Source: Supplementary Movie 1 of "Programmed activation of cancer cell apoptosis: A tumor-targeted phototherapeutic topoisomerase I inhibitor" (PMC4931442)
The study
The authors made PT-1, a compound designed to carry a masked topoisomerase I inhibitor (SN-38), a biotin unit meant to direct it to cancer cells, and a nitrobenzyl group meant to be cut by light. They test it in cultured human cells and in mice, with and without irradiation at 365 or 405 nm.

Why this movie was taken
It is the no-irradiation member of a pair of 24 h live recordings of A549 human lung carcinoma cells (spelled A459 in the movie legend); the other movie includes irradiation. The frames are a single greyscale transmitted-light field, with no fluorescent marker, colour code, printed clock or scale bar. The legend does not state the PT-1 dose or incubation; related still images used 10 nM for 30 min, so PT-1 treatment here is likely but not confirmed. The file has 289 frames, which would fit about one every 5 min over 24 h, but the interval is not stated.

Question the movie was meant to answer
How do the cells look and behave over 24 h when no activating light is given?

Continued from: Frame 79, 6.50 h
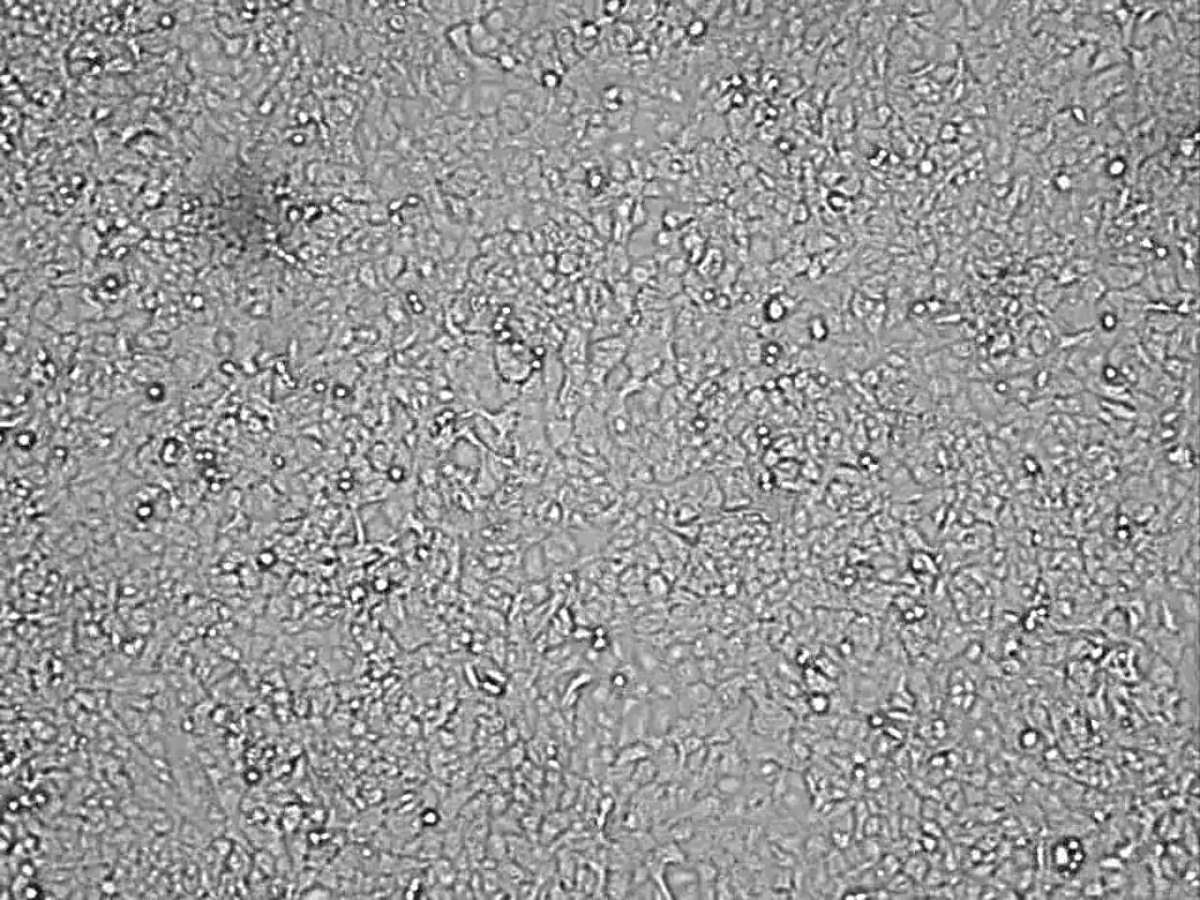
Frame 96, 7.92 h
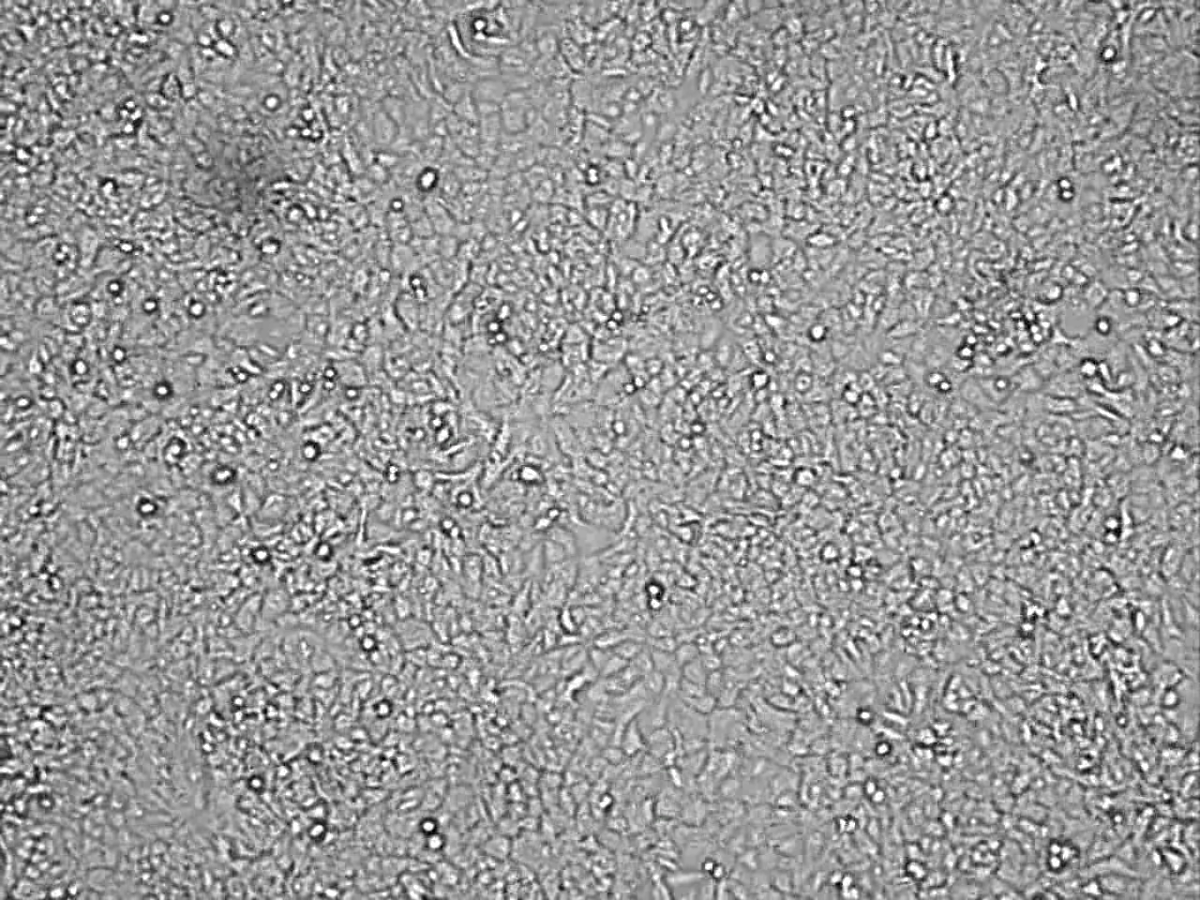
A549 cells still divide near 8 h, but a subset stays rounded longer than the quicker divisions seen earlier. Near the centre, a single refractile sphere at 7.42 h lengthens by 7.67 h and is two-lobed by 7.92 h, fitting anaphase and cytokinesis. At the left, below the shadow, another cell rounds by 7.00 h and gives way to a pair of small bodies by about 7.42 h. Right of the shadow, a cell rounds from about 7.4 h and remains single, so its fate is open.

Several spheres at the left, including some that appeared around 6.75 h, persist to 7.92 h. They could be mitotic cells delayed by the spindle checkpoint, or dead or loose cells. In the lower centre, one long-lasting sphere becomes two touching bodies by 7.92 h, either a late division or a neighbour rounding beside it. The body at the lower right now holds three or four similar lobes and has not respread, so an aberrant, multipolar division and blebbing death both remain possible.

The sheet remains attached. The lingering spheres alone do not implicate leaked SN-38, since dense untreated cultures also shed cells.

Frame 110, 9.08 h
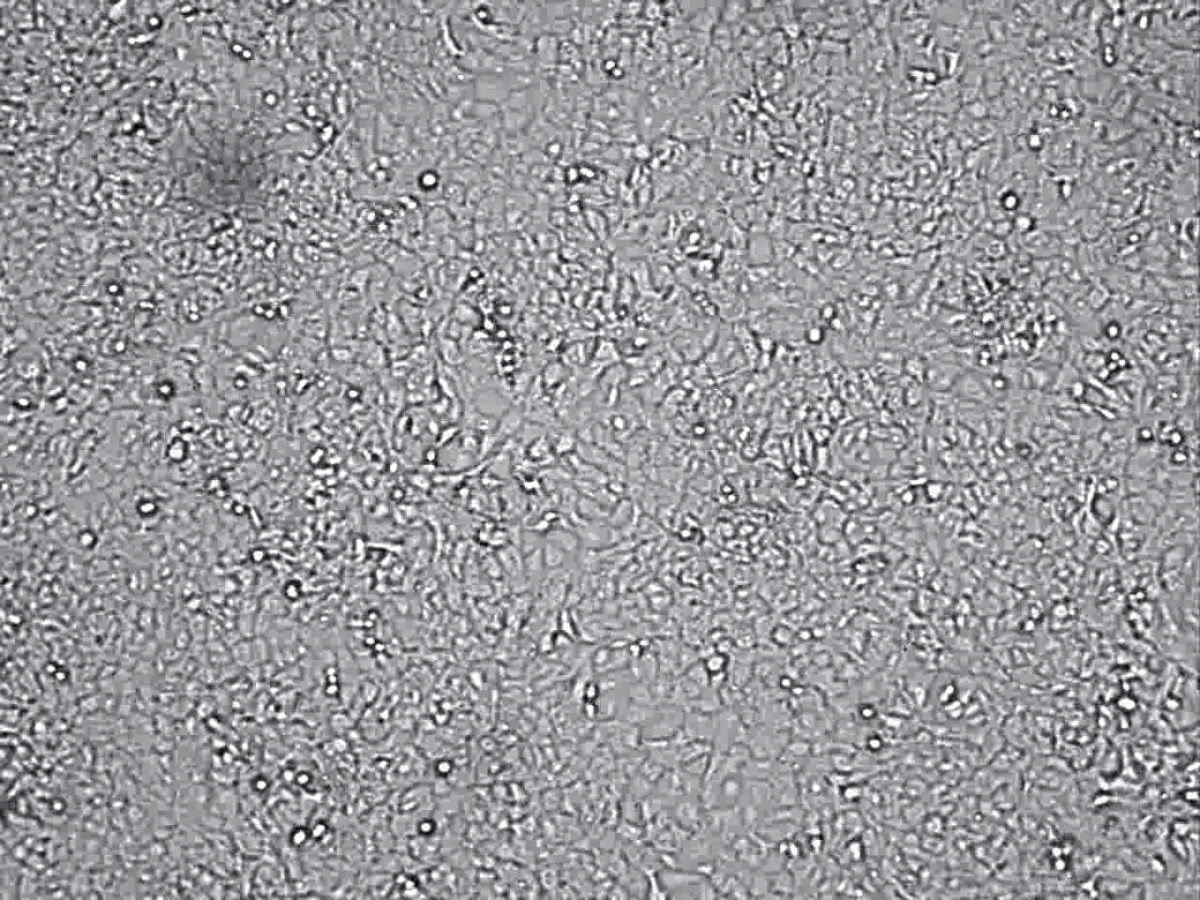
A549 cells keep completing mitosis through 9 h, while a minority stays rounded without an outcome. At the lower right, a cell that is a single sphere at 8.33–8.50 h forms two bodies by about 8.67 h, which elongate and lose refractility by 9.08 h, fitting cytokinesis and the start of respreading. A neighbouring sphere probably also splits late in the interval. The two-lobed cell near the centre has faded into the sheet, supporting division.

The touching bodies in the lower centre are back to one sphere by about 8.33 h, so a transient neighbour is likelier than the late division I considered. That sphere, several at the left and the cell right of the shadow remain round, as expected of arrested, dead or loose cells.

At the right, a crowded patch becomes more refractile, then relaxes by 9.08 h, perhaps through local contraction or piling up. The sheet remains attached, with no clear sign of a population-wide G2 block.

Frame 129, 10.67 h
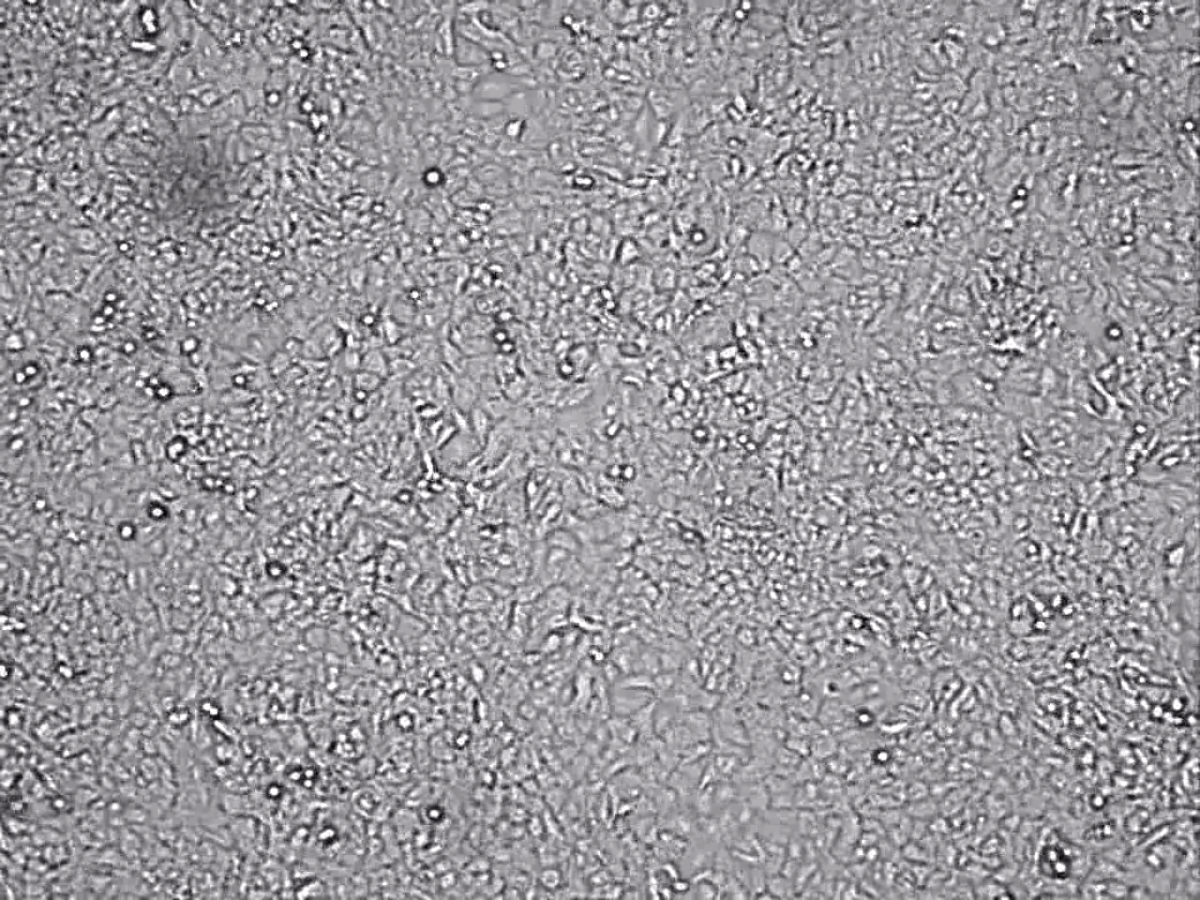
A549 cells still complete mitosis past 10 h, and these divisions are a more useful test of the cage. Between the shadow and the spindle-shaped group, an irregular cell rounds by 9.58 h, becomes two touching bodies by 9.83 h and loses refractility by 10.42–10.67 h, fitting cytokinesis and respreading. With a typical G2 of a few hours, such cells were probably in S phase at the start. If they carried PT-1, their division suggests too little free SN-38 to block them, although sublethal damage could pass through.

The sphere right of the shadow has stayed single since about 7.9 h, too long for an ordinary mitosis, so arrest or death is now likelier. Two spheres at the left shift relative to the sheet, suggesting loose attachment, and the multilobed lower-right body still has not respread. Around the thin, flat area, spindle-shaped cells draw in and reorient, probably through local contraction, while the surrounding sheet holds.

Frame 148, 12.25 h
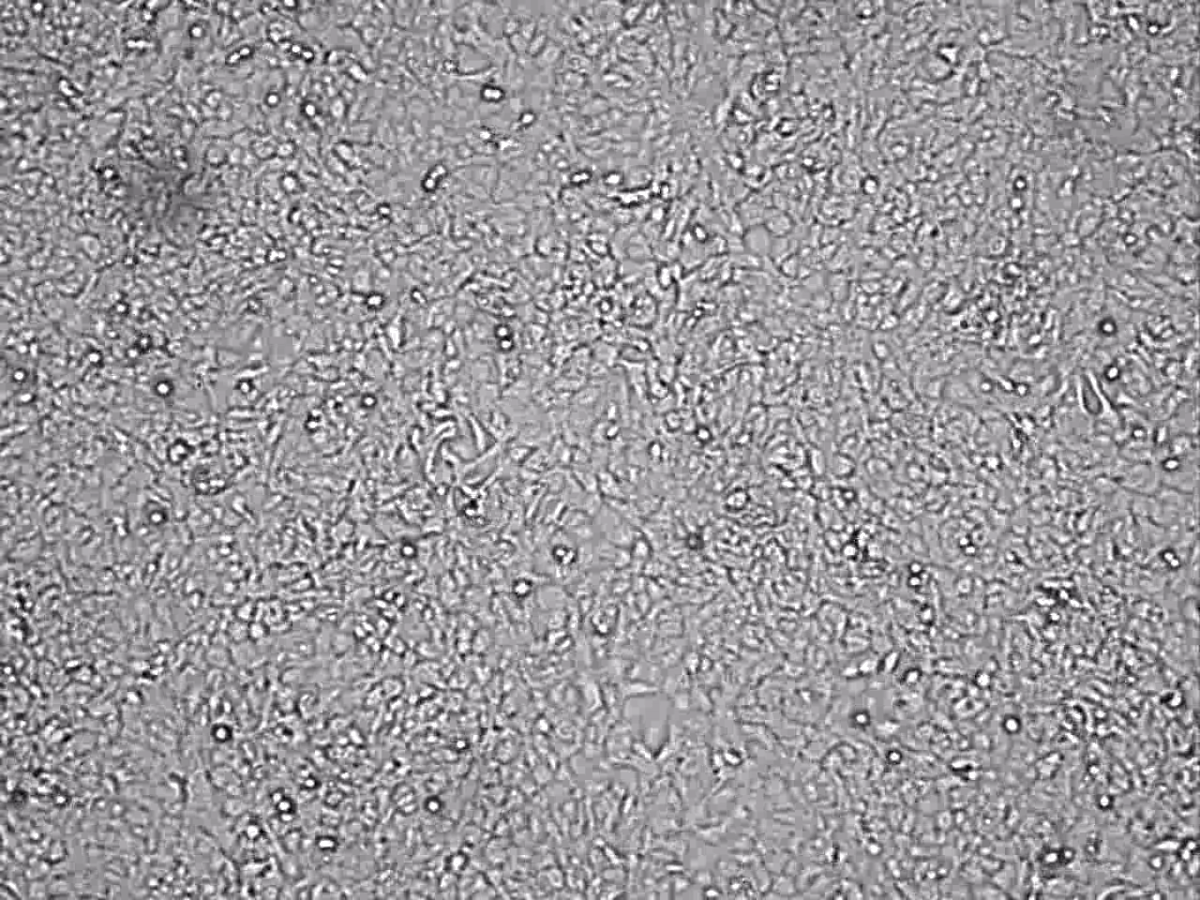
A549 cells are still dividing at 12 h, including one I had thought arrested or dying. The sphere right of the shadow, single since about 7.9 h, stays round through 11.75 h, then becomes two touching lobes by 12.00 h. This fits a spindle checkpoint delay of about four hours ending in anaphase, though the lobes have not respread and late blebbing remains possible. Such a delay could reflect misaligned chromosomes, common in aneuploid lines, or DNA damage carried into mitosis.

Faster divisions continue: at the left, a sphere becomes two bodies by 10.92 h and fades into the sheet by about 12 h, and near the top centre, a cell round at 10.92 h is paired by 11.50 h. Below the spindle-shaped group, a cell rounds strongly by 11.17 h, then turns irregular, so its fate is open.

A smooth patch widens in the lower centre, through spreading of a thin cell or neighbour retraction. Elsewhere the sheet holds, giving no sign of widespread leaked-drug toxicity.

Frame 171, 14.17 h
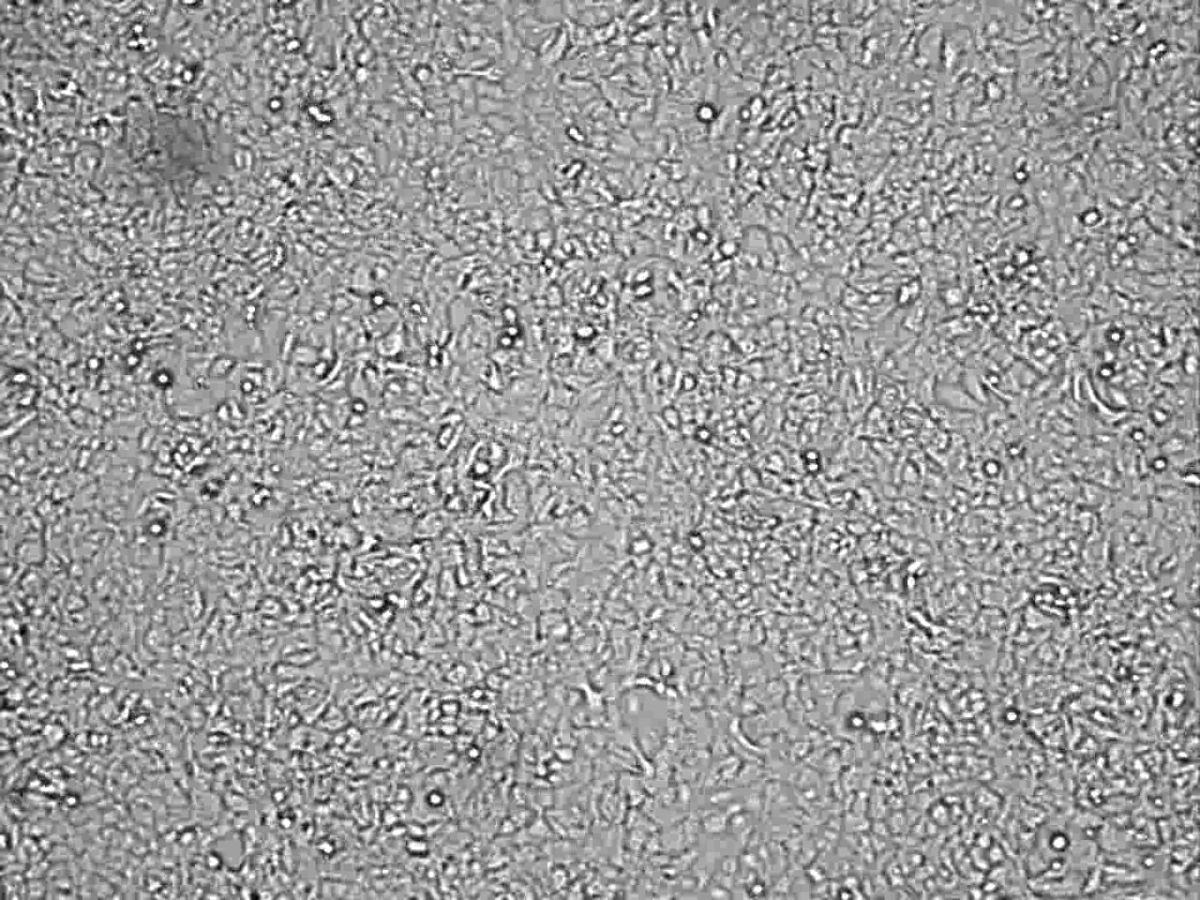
A549 cells still enter mitosis at 14 h, but they now divide less often. Clear sphere-to-pair divisions drop from roughly nine or ten an hour early on to at most about four an hour here, and strongly refractile cells become scarcer. Contact inhibition in a crowded sheet, medium depletion, illumination stress, or an S/G2 arrest from leaked SN-38 could each cause this; the movie cannot choose between them.

The delayed cell right of the shadow does not yield two visible daughters. Its two lobes draw back into one smaller, rounder body by 12.58 h, which dims into the sheet by 14.17 h. That fits furrow regression to a binucleate cell, a daughter lying over the other, or death. Near the top centre, an irregular bright cell rounds into a sphere by 14.00 h, probably entering mitosis.

Around the thin, flat area, the curved spindle-shaped cells lose their ring arrangement by 12.92 h, probably by pulling inward; rounded bodies sit there by 14.17 h.

The cells that do divide were probably in S phase partly during the recording, so replication is not uniformly blocked. The sheet remains attached, but A549 cells can arrest for a day in low-dose camptothecin with few deaths (PMC2841137).

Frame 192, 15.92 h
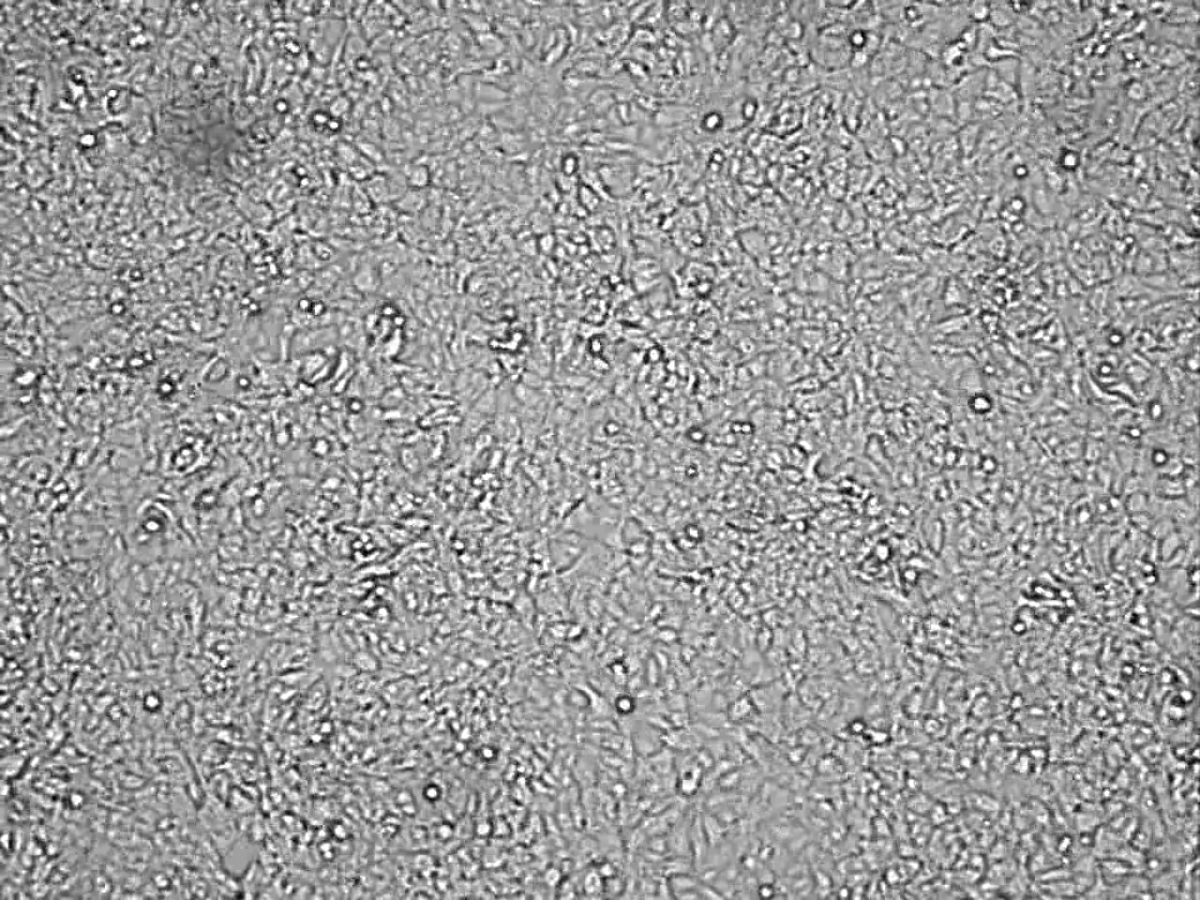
A549 cells are still entering and completing mitosis near 16 h, though less often than in the first half of the recording. The sphere near the top centre stays single through 14.42 h, is two bodies at 14.50 h and thins back into the sheet by about 14.9 h, a complete rounding, cleavage and exit within about an hour. A different cell rounds in the same place from about 15.4 h. Below the shadow, beside a smooth patch, another cell stands out as a single refractile sphere by 15.58 h and is two touching bodies by 15.92 h, which fits anaphase and cytokinesis. Several new spheres also appear by 15.92 h in the upper right and right of centre, probably cells rounding for mitosis, though their outcomes are open.

The smooth patch below the shadow widens until about 15.33 h, then partly regains texture as spindle-shaped cells curve around it. The older lower-centre patch also becomes less distinct. Local retraction followed by respreading or migration could explain both.

A few spheres at the left remain unchanged, so some cells may be dead or arrested, while a compact rounded body there has become a rosette of several bodies. The sheet otherwise stays attached, with no shift toward widespread death.

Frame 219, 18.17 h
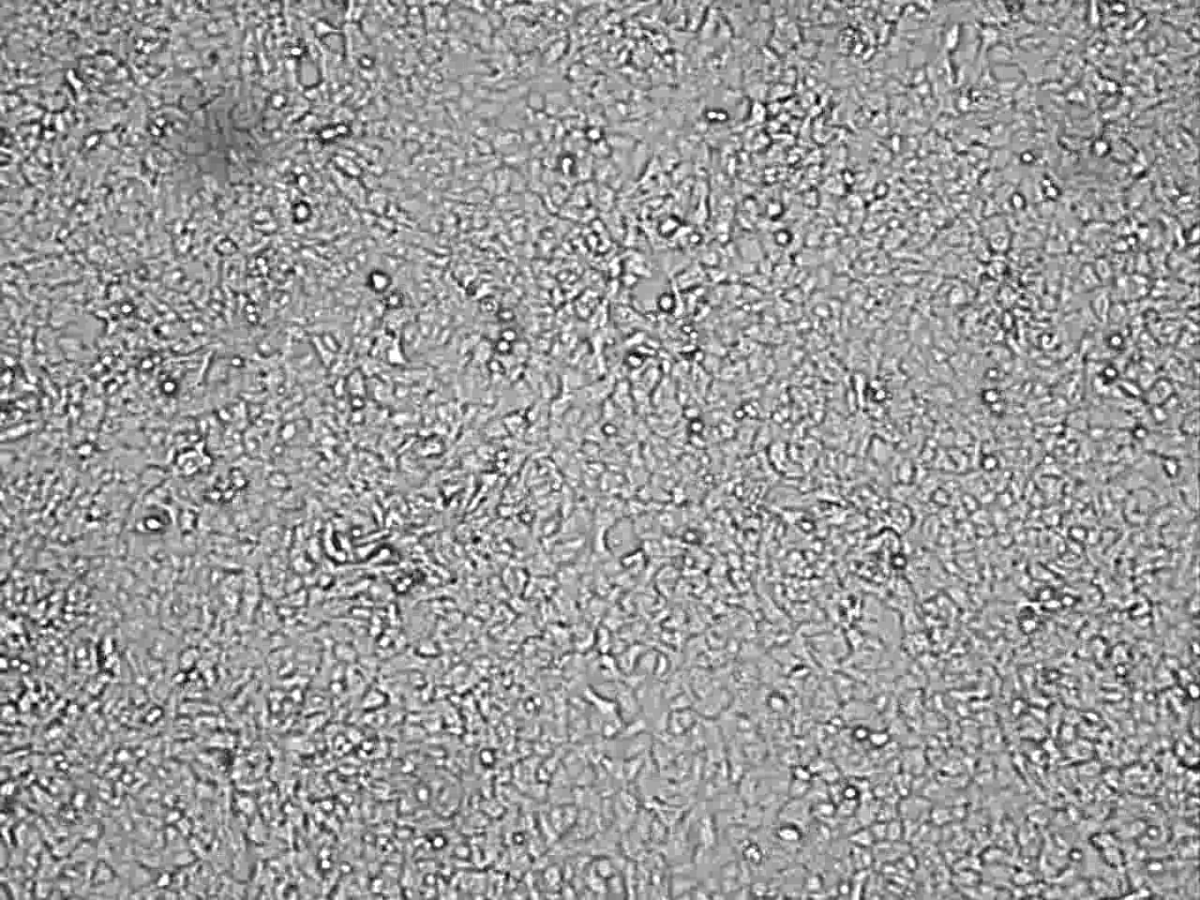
A549 cells still complete mitosis past 18 h, but several now round for longer or end abnormally. The rounded cell near the top centre is refractile from 15.75 h, stays single through 17.08 h and becomes two touching bodies by about 17.2 h, fitting cytokinesis after a longer wait than in many earlier cells. Right of centre, the sphere left open last time turns irregular by 16.58 h and is three bodies at 16.83–17.00 h, then shrinks in contrast without clear daughters. A multipolar spindle, which near-triploid lines such as A549 could be prone to, or blebbing death would both fit.

Below and to the right of the shadow, an irregular cell at 16.33 h is a sphere by 16.67 h and a pair from about 16.8 h. It looks like one irregular body again from about 17.75 h. One daughter may have flattened or lie over the other; failed cytokinesis, which leaves a binucleate cell, is also possible.

Above centre, a cell cluster contracts and a smooth patch opens beside it, probably a gap or a thinly spread cell, while the lower-left patch regains texture. The sheet is rearranging locally, not detaching. A few unchanged spheres at the left remain possible dead or arrested cells.

